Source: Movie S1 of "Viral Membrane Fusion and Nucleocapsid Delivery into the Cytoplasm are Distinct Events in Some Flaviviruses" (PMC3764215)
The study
The authors follow how virus-like particles of Japanese encephalitis virus (JE-VLPs, non-infectious particles made from the prM and E proteins) and yellow fever virus particles enter cells, using single-particle tracking in live cells, liposome fusion assays, and RNA delivery and infectivity assays with and without inhibitors.

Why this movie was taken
It is the basic live recording of JE-VLPs added to Vero cells, with no inhibitor mentioned in the caption. The particle envelope carries the lipid dye rhodamine C18 (R18, red) at self-quenching concentration, so it is dim while concentrated and brightens if it is diluted into other lipid. Nuclei are stained with Hoechst (blue; colour inferred from the methods). Particles stay in the medium during filming. Single-panel time-lapse confocal imaging, 4 µm slice, 37°C; one frame every 10 s, 121 frames, about 20 min in all. No clock or scale bar is visible in the frames supplied.

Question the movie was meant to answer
Does the R18 signal of the particles change after they are added to cells, and if so when, where, and how does it behave over time?

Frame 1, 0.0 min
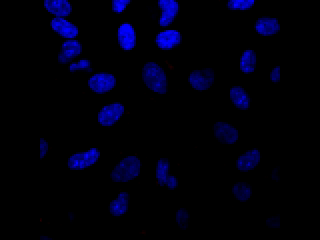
The cells here are Vero cells, an African green monkey kidney epithelial line, prepared to meet JE-VLPs: lipid envelopes studded with the viral E glycoprotein but lacking a genome, so they can enter but not replicate. In other work, flaviviruses bind surface attachment factors and are taken up, usually in clathrin-coated pits, into endosomes. There, acidification breaks E dimers apart, exposes their fusion loops and drives them to refold into trimers that pull the viral and endosomal membranes together. R18 packed in the particle envelope quenches itself, so dequenching would report lipid mixing when the envelope merges with a larger membrane. It cannot by itself show that a fusion pore opened or contents were released, and slow dye transfer without fusion could also raise the signal.

At the start, almost no R18 signal is present. The Hoechst-stained nuclei, mostly smooth ovals with a few lobed ones and no obvious mitotic figures, mark a field of interphase cells whose surrounding cytoplasm is nearly dark. A handful of very faint patches lie between or beside nuclei; they could be cellular background or a few particles, and nothing here separates the two. Darkness has two readings: particles may be present but quenched, or they may not have been added yet, in which case this is the cells' own baseline.

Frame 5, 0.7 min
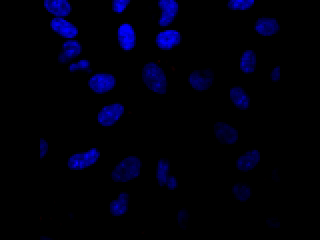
The Vero cells still show no R18 signal above flicker, so this stretch sets a baseline. If particles are already present, they remain quenched; if they have not yet been added, the darkness is simply that of unexposed cells. The few faint patches shift slightly and fade or return from frame to frame without a steady rise. The patch beside the large central nucleus goes from elongated to a dimmer, more compact spot. A small spot near that nucleus's upper edge shows only in the latest frame, and only persistence and brightening there would make it an early event.

The quiet cannot be taken as a delay between binding and fusion, because nothing in the frames shows when the particles reached the cells. For the same reason it says nothing yet about dye transfer on contact. The nuclei hold their positions and shapes, so the cells are stable; their Hoechst signal falls by about a tenth across the field, from bleaching or a slight focus drift, which could hide faint particles too.

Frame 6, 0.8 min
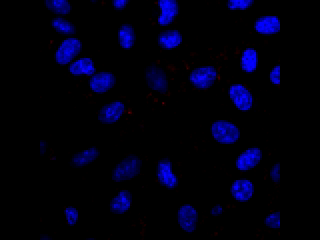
Vero cells now show many faint R18 spots in the spaces around their nuclei, probably because JE-VLPs have just been added, although this 10 s step cannot be read as a burst of fusion. The paper's nocodazole and wortmannin recordings jump at the same frame, and in the wortmannin one bright free particles enter a previously dark field, so a pause to add particles is the likeliest cause. Adding medium would also explain the disturbed optical slice: many nuclei on one side of the field brighten, others (including the large central one) dim, and a few previously invisible ones appear. DNA content cannot change like that in seconds, so part of the new signal could also come from a newly sampled depth.

The spots are discrete and lie mostly beside nuclei, as expected for particles at the cell surface, though endosomes would look alike without a membrane marker. Seconds after addition, surface binding is the more likely state. A weak patch already beside one nucleus is now brighter in the same place; refocusing alone could do that. Growth from this new baseline, as focus settles, will be the better test.

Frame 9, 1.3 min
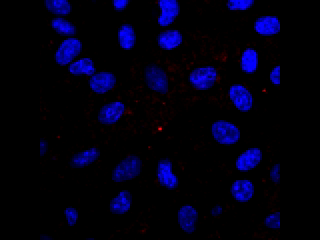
The central Vero cells now carry a spreading granular R18 signal, many times stronger than half a minute earlier. Their nuclei also brighten, by about 15% on average, so focus is still recovering, but that is far too little to account for the R18 rise. Particles accumulating on these cells, early dye transfer into their membranes, or both are the likely sources.

Bright, compact R18 spots also appear. The brightest, below the large central nucleus, has no clear precursor there 10 s earlier. A second lies near the nuclei at the opposite side of the field, and a few weaker ones appear in the same frame. Lipid mixing could light single particles or small clusters this way, but aggregates settling from the medium would too. Endosomal fusion would be surprisingly early: in a related monkey kidney line, dengue particles first fused about 5 min after infection and on average at 12.5 min [PMC2592694]. Arrival and binding are therefore the better first guess, and persistence matters. Existing spots do not brighten together: one below the central nucleus stays put and fades, while the cluster beside a neighbouring nucleus becomes more diffuse.

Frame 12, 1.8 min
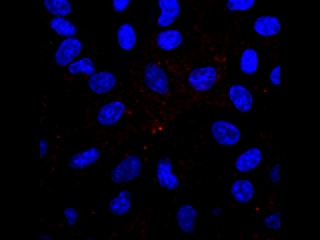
Vero cells are holding R18-bearing particles in place rather than just letting them drift past. The bright spot below the large central nucleus stays put for 30 s, whereas a free particle would diffuse out of the slice within seconds, so it is probably surface-bound or internalised. It gains no brightness, losing about 15% soon after it appears. Dye merged into the plasma membrane should spread out quickly, so its compactness fits a small endosome that has already dequenched, or an unfused aggregate. A fainter patch builds stepwise beside it, a better candidate for ongoing dequenching or local accumulation. The spot below makes one short hop, then stops, as a tethered or vesicle-borne particle might.

Granular R18 around the central nuclei thickens by about half and ends abruptly against a dark neighbouring area, suggesting that some cells take up more dye. Nuclei across the field brighten by only about an eighth over the same half minute, so recovering focus contributes but probably does not explain all of it. Elsewhere, the second bright spot from before fades, and a new one appears only in the last frame.

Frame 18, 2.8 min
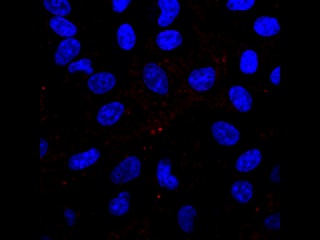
The Vero cells acquire new R18 spots one at a time in different places, suggesting that each particle or cluster follows its own schedule. One appears near the lower-left nuclei by 2.0 min, another below the lobed nucleus by 2.2 min, and one at the field's left edge by 2.3 min. Each is still near where it appeared at the end, with only small hops, so these are probably bound or endosomal. Dequenching on stalled particles would give such abrupt onsets, but so would arrival from the medium or another focal depth; no dim precursor is resolved.

The older pair below the central nucleus stays put for another minute. The fainter patch condenses into a compact spot and stops gaining brightness, so the ongoing dequenching I suggested is not sustained. Its partner dims slightly, as bleaching or dye spreading could cause. The granular R18 around the central nuclei keeps its sharp boundary but no longer thickens, which argues against steady dye transfer into cell membranes.

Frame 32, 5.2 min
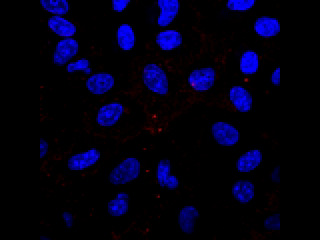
The Vero cells gain four more compact R18 spots between about 3 and 3.5 min, and all four stay nearly in place to the end. The cells show one below the central nucleus and another between two nuclei on the right by 3.2 min; one overlapping the nucleus right of the central one follows at 3.3 min and one between two lower nuclei at 3.5 min. Each goes from background to nearly full brightness within a single 10 s step, then holds or dims slightly. Hemifusion could be that fast: single JE-VLPs on an acidified planar membrane lit up suddenly, about 7 s after the pH drop on average, but their R18 then faded within tens of seconds as it spread [PMC4635454]. Spots that stay bright and compact would need a small closed target, such as a vesicle inside an endosome. An already bright aggregate landing and sticking would look the same, and would explain the missing precursors.

The spot overlapping a nucleus probably lies in cytoplasm or on membrane above or below it within the 4 µm slice. Other spots decline: one near the lower-right nuclei falls to background and the left-edge spot fades, probably by moving out of focus, bleaching or dye spreading. The granular background drops slightly, so there is no sign yet of dye steadily leaking into the cells.

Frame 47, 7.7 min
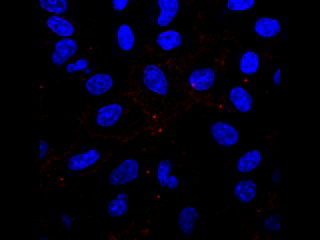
The Vero cells keep their R18 spots in place while a few new ones join, consistent with scattered, unsynchronised arrival or dequenching. Near the right-hand nuclei, a cell shows a compact spot from 6.5 min that then stays put, and a weaker one settles on the border between the central cell and its lower-left neighbour at about the same time. Another brightens beside the lower-left nuclei by 6.8 min, close to a dimmer spot that persists beside it, so it is a second particle rather than the first one hopping.

A larger, brighter spot left of the nuclei is seen only at 6.0 min. It was probably an aggregate crossing the slice in the medium, showing that bright R18 need not mean fusion and that persistence matters.

The older spots below the central nucleus and over its right-hand neighbour hold for another 2.5 min, probably because their dye is confined in endosomes or unfused clusters. R18 along curved bands, probably cell margins, starts to rise after about 6 min, by roughly 15%, while the cell interiors barely change and the nuclei keep their brightness. Slow dye transfer into membrane, or particles gathering at cell edges, is therefore more likely than a focus change. The left-edge spot I described as fading is still present.

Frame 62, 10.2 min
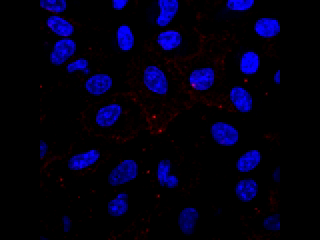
The Vero cells hold most of their R18 spots without much further brightening, while dye now builds steadily along cell borders. The pair below the central nucleus, the spot over its right-hand neighbour and those between the right-hand nuclei barely move, as expected if dye is confined in slow endosomes. Unfused particles stuck to the surface would also stay put, and the plateau alone cannot separate the two.

New compact spots are few. One joins the spot near the lower-right nuclei at 9.7 min, through arrival or local dequenching, and another appears at the same time beside the lower nuclei, not far from the lower-left pair, which keeps its brightness.

R18 traces the edges of the central cells more clearly, with an arc above and a tapering edge around the older pair. Border signal rises by about 30% over the interval and many small puncta emerge along it, while Hoechst in the nuclei is unchanged, so focus is unlikely to explain it. Dye entering lateral membrane seen edge-on, or particles gathering there, would do so. The signal is therefore no longer only in isolated particles.

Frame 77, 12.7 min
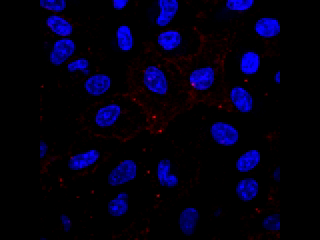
The central Vero cells keep accumulating R18, along their borders and across their bodies, by about a quarter to a third in 2.5 min, while nuclear Hoechst falls slightly. Focus or brighter illumination would raise both, so more dye is reaching these cells, through slow transfer from particles, fusion somewhere in the cell, or binding of more particles.

The cell at the centre also gains one well-resolved R18 spot, overlapping its nucleus and so probably in cytoplasm or on membrane above or below it. The spot is not evident at 10.7 min, is faint at 11.0, strengthens until about 12 min, then stays put at similar brightness. A rise over about a minute at one position fits a stalled particle losing its quenching better than sudden arrival of a bright aggregate, but it is slower than the abrupt hemifusion of single JE-VLPs on an artificial membrane [PMC4635454]. Slow dye transfer, drift into the slice or local accumulation remains possible. Onset this late would suit a particle needing time to reach an acidic endosome, though pH is not reported here.

Most older spots remain compact and change little; the brightest, below the central nucleus, gains nearly a fifth.

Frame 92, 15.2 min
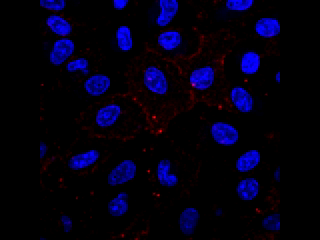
The Vero cells at the centre now carry R18 along much of their shared borders, most clearly in the arc beneath the upper nucleus and the seam between the central cell and its right-hand neighbour. Border signal climbs gradually by about 15% through the interval, with nuclear Hoechst steady and the cell interiors nearly level, so this continues the earlier rise and is not a focus change. Lateral membranes seen edge-on would concentrate dye this way, so slow transfer into plasma membrane, or particles held between cells, probably contributes. Neighbouring cells stay dark, so uptake differs from cell to cell.

Among isolated spots, a second one sits beside that below the lobed nucleus from 13.2 min, and another shows at the field's lower edge from 12.8 min and moves slowly inward; both are still there at the end. Separation of a cluster, arrival or local dequenching could explain the first. The spot over the central nucleus holds its place and brightness, which supports a stalled particle over a transient passer-by, but does not prove it is endosomal. Several older spots, including the pair below that nucleus, brighten by 15–20%. Stationary particles gaining signal while Hoechst does not would fit slow, continuing dequenching, or more particles joining a cluster.

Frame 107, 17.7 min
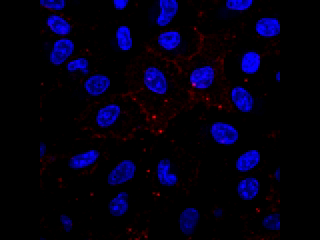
The Vero cells are still gaining discrete R18 signals after 15 min, so particles have not finished dequenching or arriving. The central cell and its right-hand neighbour each acquire a compact spot below the nucleus between 15.2 and 15.7 min, and both spots then hold their place at roughly steady brightness. Each appears within a single 10 s step, repeating the earlier pattern. Lipid mixing within small compartments could do this; tethering of an already bright aggregate would look similar.

The spot near the lower edge is not stalled. It creeps by about a third of a nuclear length over the interval, fastest between about 16 and 17.5 min, while nearby nuclei stay put, so stage drift cannot explain it. Slow vesicle transport, or a surface-bound particle carried by membrane or actin flow, is more likely than free diffusion.

R18 along the central cells' borders now rises by less than a tenth, so the filling of these membranes is levelling off. Depletion of nearby donor particles, or bleaching balancing slow delivery, could explain that. Several older compact spots, by contrast, continue to brighten by around 10%.

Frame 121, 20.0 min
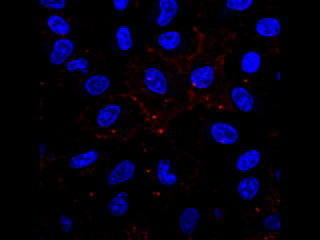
The Vero cells end the recording with the brightest R18 still confined to compact, nearly stationary spots. The spots over the central and right-hand nuclei hold their level, while the lower and brighter of the older pair below the central nucleus gains about another tenth. Long confinement with slow brightening fits dye still being released in small compartments, probably endosomes, though stuck aggregates that gather particles or slowly lose dye to nearby membrane remain possible.

The two spots acquired after 15 min both persist: the one below the central nucleus loses about a tenth and its right-hand counterpart does not fade. A clearer loss is in the spot beside the lower-left nuclei, which drops by about a third while others stay bright, so bleaching alone is unlikely; dye spreading or leaving focus could explain it. The creeping spot near the lower edge makes only a short further advance, so its transport was not sustained.

The cell left of the older pair shows a new spot below its nucleus only at 20.0 min, too late to separate dequenching from arrival. R18 along the borders stays level, consistent with delivery and loss roughly in balance, while neighbouring cells stay dark, so dye delivery remains uneven between cells.

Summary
JE-VLPs bind Vero cells and, in other work on flaviviruses, enter by endocytosis; endosomal acid then makes E merge viral and endosomal membranes. Diluting R18 into the larger membrane should relieve its quenching. Here the cells were almost dark for the first 0.7 min, probably before particles were added: the paper's other two recordings change abruptly at the same frame, and in one of them free particles then appear. R18 rose on the central cells until about 2 min, partly as focus recovered, and dipped slightly to about 6 min. Compact spots appeared from 1.3 min, one at a time and mostly within a single 10 s step, notably between 2 and 4 min, at 6.5–7 min and after 15 min; one over the central nucleus strengthened from about 11 to 12 min. Most stayed nearly in place; some kept a steady level, several slowly brightened, a few faded and one crept. From about 6 min R18 also built along the central cells' borders, roughly doubling by 15 min and then levelling off, while Hoechst declined slightly. That rise is not a focus effect; dye transfer into membrane or particles gathering there probably produced it.

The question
Yes, R18 signal increases after particles meet cells, in two forms: discrete, asynchronous spots beside or over nuclei from about 1.3 min, many of which persist, and a slower diffuse and border signal from about 6 min in some cells (compare 0.0, 1.3, 5.2, 12.7 and 20.0 min). Total R18 in the field about doubles between 6 and 20 min. The best candidates for dequenching in place are the spot over the central nucleus, rising between 10.7 and about 12 min, and older stationary spots such as the one below that nucleus, which roughly doubles after 5 min. The movie does not show whether most spots are dequenching particles or arriving aggregates, because most have no visible precursor, nor whether they lie in endosomes. The earliest come sooner than dengue fusion in related cells, first seen at about 5 min and averaging 12.5 min [PMC2592694], so early spots are more safely read as arrivals. It cannot show acid dependence, pore opening or genome release.

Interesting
First, the central cells take up R18 while some neighbours stay dark, with a sharp boundary between them. Receptor abundance, endocytic activity or cell height could differ. I am fairly sure of the pattern, not the cause; z-stacks with a membrane marker, attachment-factor staining and transferrin uptake would test it.

Second, several spots stay compact for over 15 min. On an open planar membrane, R18 from fused JE-VLPs faded within tens of seconds, and these particles fused well with liposomes resembling multivesicular bodies but not plasma membrane [PMC4635454]. Dye may therefore be trapped in small vesicles inside endosomes, or these may be stuck, unfused aggregates. I am confident of the persistence, but unsure of the compartment. Rab5/Rab7 markers, bafilomycin and a fusion-defective E mutant would separate these, and a second, non-quenching particle label would distinguish dequenching from arrival.

Third, the diffuse and border R18 differs between the paper's recordings: with wortmannin, compact spots accumulate but almost no diffuse signal does, whereas with nocodazole diffuse signal still builds strongly. Stationary spots thus do not by themselves imply that dye reaches the rest of the cell, and spreading may need phosphoinositide-dependent trafficking. With one field each and unknown dose and display settings, confidence is low; matched fields, washed particles and a labelled, fusion-defective control would test it.

